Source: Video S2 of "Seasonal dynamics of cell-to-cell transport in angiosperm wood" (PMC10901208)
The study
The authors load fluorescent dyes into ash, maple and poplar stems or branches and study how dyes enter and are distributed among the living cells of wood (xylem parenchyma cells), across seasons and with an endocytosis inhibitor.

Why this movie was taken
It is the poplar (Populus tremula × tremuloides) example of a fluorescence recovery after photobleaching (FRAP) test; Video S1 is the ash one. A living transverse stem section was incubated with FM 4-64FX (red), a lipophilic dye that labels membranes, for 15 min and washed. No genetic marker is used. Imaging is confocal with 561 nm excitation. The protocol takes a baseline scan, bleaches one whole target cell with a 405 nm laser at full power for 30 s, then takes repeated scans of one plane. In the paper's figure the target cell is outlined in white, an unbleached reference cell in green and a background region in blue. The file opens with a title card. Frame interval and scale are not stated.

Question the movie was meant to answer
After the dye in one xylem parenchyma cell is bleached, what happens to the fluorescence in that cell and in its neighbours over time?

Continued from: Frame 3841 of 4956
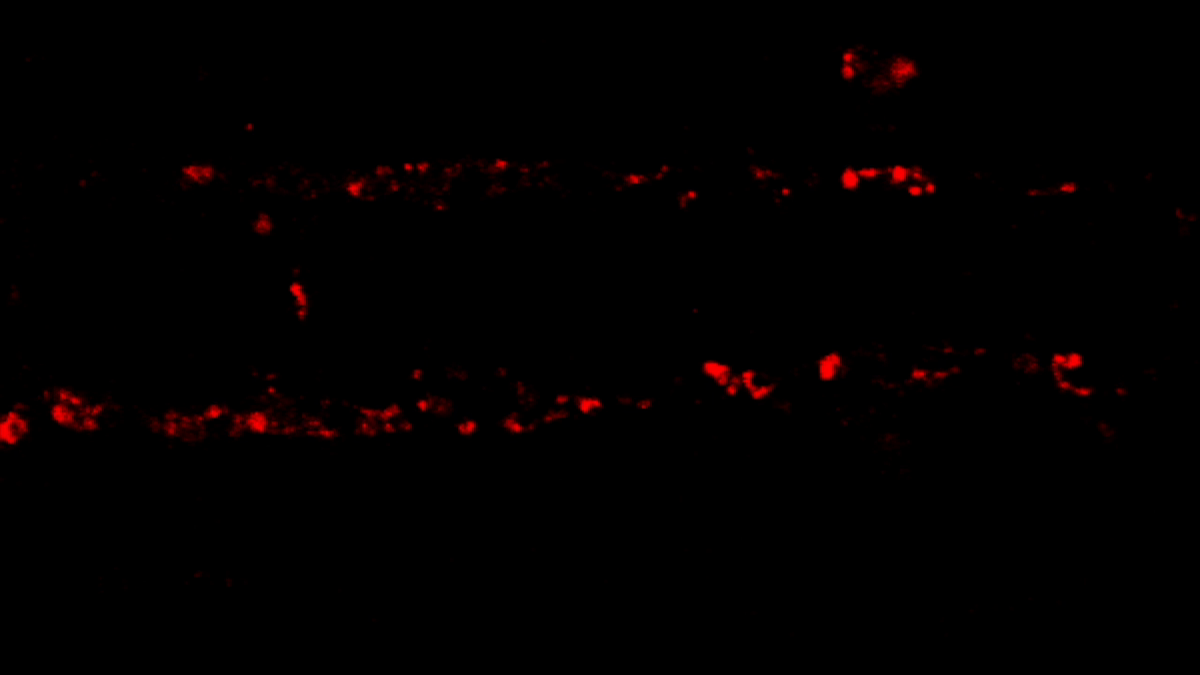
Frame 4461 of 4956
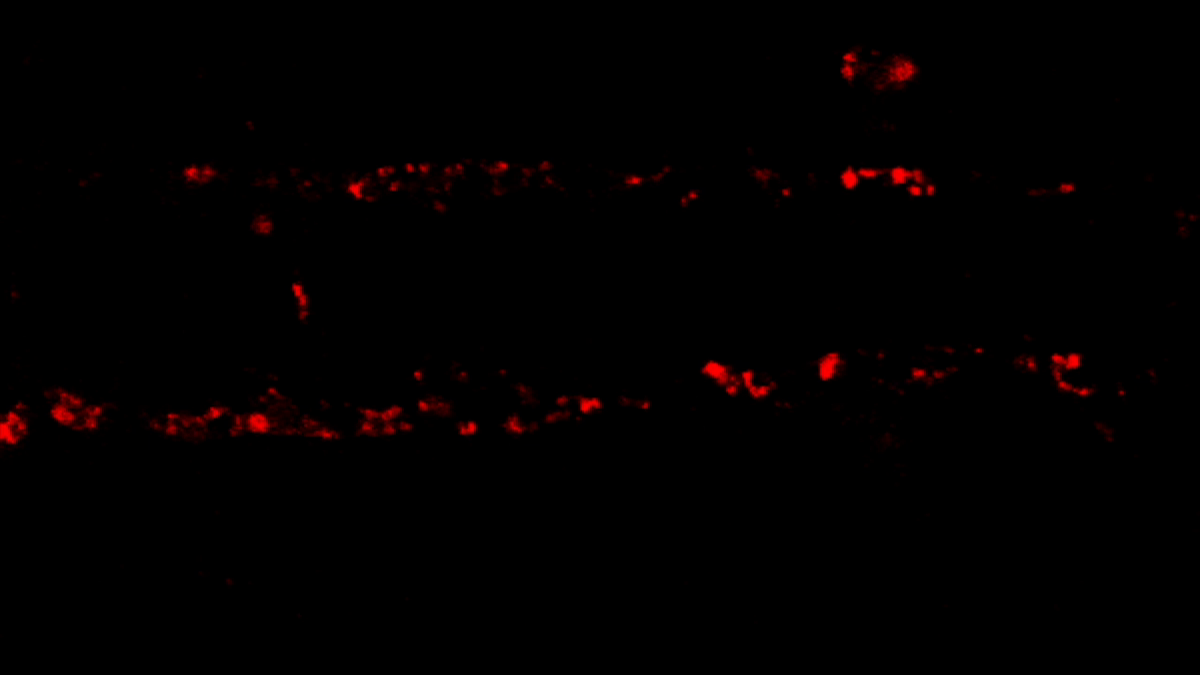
The bleached ray cell gains a little more FM 4-64FX, from about 42% to 46% of its pre-bleach signal, with its edge points and inner specks better separated. The second ray declines from about 58% to 55%, the nearby stretch of the same ray from 35% to 31%, and the conduit-wall deposit becomes thinner. The target is thus close to as bright, relative to the second ray, as it was before the bleach, if the second ray's decline is a fair measure of scan bleaching.

A recovery this extensive suggests that much of the dye can be exchanged. Lipid movement along the desmotubule membrane is known in other plants (PMC3866517), so FM 4-64FX could pass between ray cells this way if some reaches the endoplasmic reticulum, or along the plasma membrane lining the pore. Uptake by endocytosis is another possible route, since vessel-associated cells of wood take up solutes from conduits by it (PMC8235782). The movie cannot tell these routes apart.

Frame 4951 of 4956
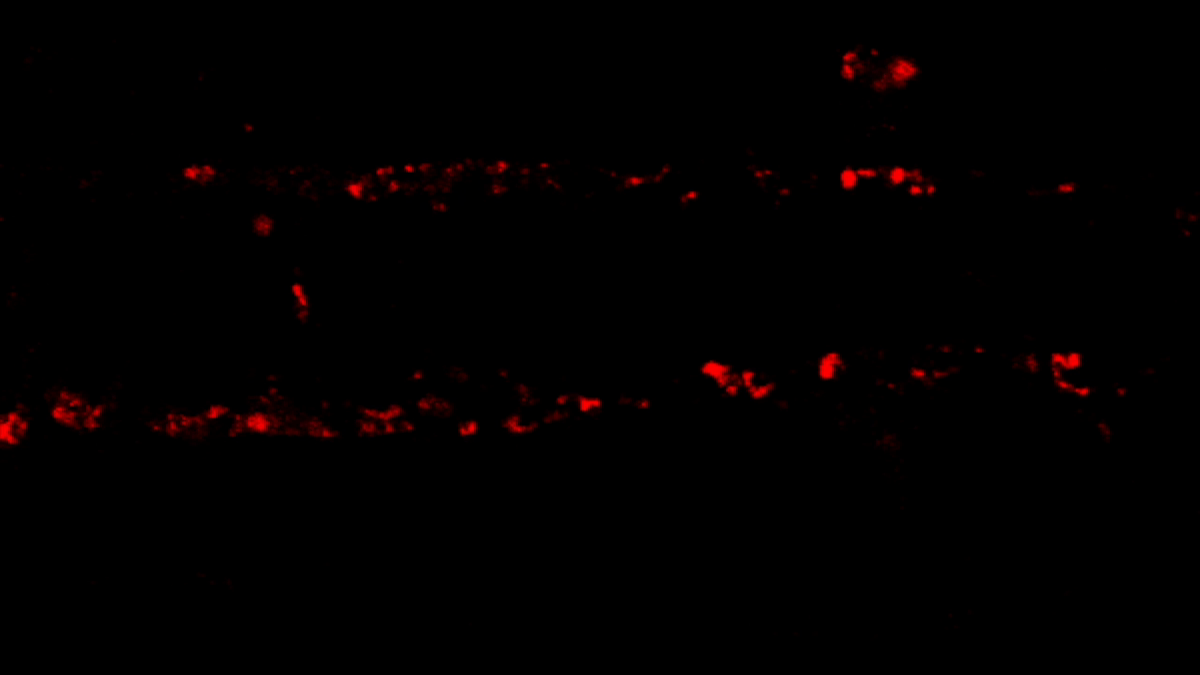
The bleached ray cell ends the movie partly refilled with FM 4-64FX, at about 46% of its pre-bleach signal compared with about 11% just after the bleach. It does not gain further in this last interval, so the raw signal has reached a plateau. The other structures still fade: the second ray ends at about 52% of its pre-bleach signal, the conduit-wall deposit at about 45%, and the nearby stretch of the same ray at about 27%. The plateau is therefore probably a balance between dye returning and scan bleaching, rather than the limit of exchange.

Across the whole record the target is the only cell with a large sustained rise, along its full length and at its original sites. That fits supply from outside the cell, with neighbours and walls both possible. The neighbours' losses agree with donation but are not confined to them, since parts of the second ray fade nearly as much. An unbleached reference cell corrects for scan bleaching, but cannot separate plasmodesmal transfer from uptake of wall-held dye or from reversible bleaching.

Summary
Ray parenchyma cells form living files through mostly dead wood. In the labelled still, FM 4-64FX fills them as clumps and strands, probably largely internal membranes, while vessel and fibre lumens are nearly empty. One scan of the filled target follows (about frame 298). By frame 307 the cell, which lies beside a vessel element, has fallen to about 11% of its pre-bleach signal.

The target then refills slowly and steadily: to about 15% by frame 741, 23% by 1361, 30% by 1981, 37% by 2601 and 46% by 4461, where the raw signal levels off. Half of the total rise is reached by about frame 1800. Dye returns along the whole cell at its original, stationary sites, without a front from either end. Meanwhile nearly all other stained structures fade; the second ray ends at about 52% of its pre-bleach signal. Measured against that ray, the target has regained close to 90% of its pre-bleach share, an estimate that assumes the second ray's decline is scan bleaching and is limited by saturated clumps. Elapsed time is unknown because the frame interval is not stated.

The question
The bleached cell clearly recovers, about fourfold from its post-bleach minimum, while its neighbours lose signal. The stretch of the same ray beyond one end falls to about 27% of its pre-bleach level, and the dim patches at the other end to about a third of their first post-bleach level, both more than the second ray as a whole. Donation predicts this. But the conduit-wall deposit falls to about 45%, and parts of the second ray and distant parts of the same ray fade as much as the neighbours, so scan bleaching accounts for an unknown share. The ash movie behaves alike: its bleached cell drops to about an eighth of its starting signal and regains nearly half while the cells beside it dim. The movies therefore show recovery, consistent with exchange between living cells, but not its route. Uptake of wall-held dye, entry from out of plane and return from a reversible dark state remain possible; the last is a known FRAP artefact with fluorescent proteins (PMC4169462).

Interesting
1. Dye returns to the places that held it before the bleach, and every segment along the cell rises together. Delivery into the cell may therefore be slower than spread inside it. I am confident of the pattern, but not of the compartments' identity. Organelle markers, z-stacks and a bleach in chemically fixed tissue, where only reversible recovery should remain, could test it.

2. The nearest parts of the same ray fade more than the second ray as a whole. They might be donating dye, but confidence is low, because fading is uneven across the section. Bleaching both neighbours as well should slow recovery if they are donors; callose induction should slow plasmodesmal transfer, and an endocytosis inhibitor would test uptake from the wall.

3. FM 4-64FX also sits on the wall of a wide conduit near the target and loses about half its signal. It could be a parenchyma fragment, membrane residue or dye bound to pit material, and possibly an extracellular reservoir. I am confident of the signal, but unsure of its nature. Unstained controls, spectral imaging, plasmolysis and longer washing would help separate these.

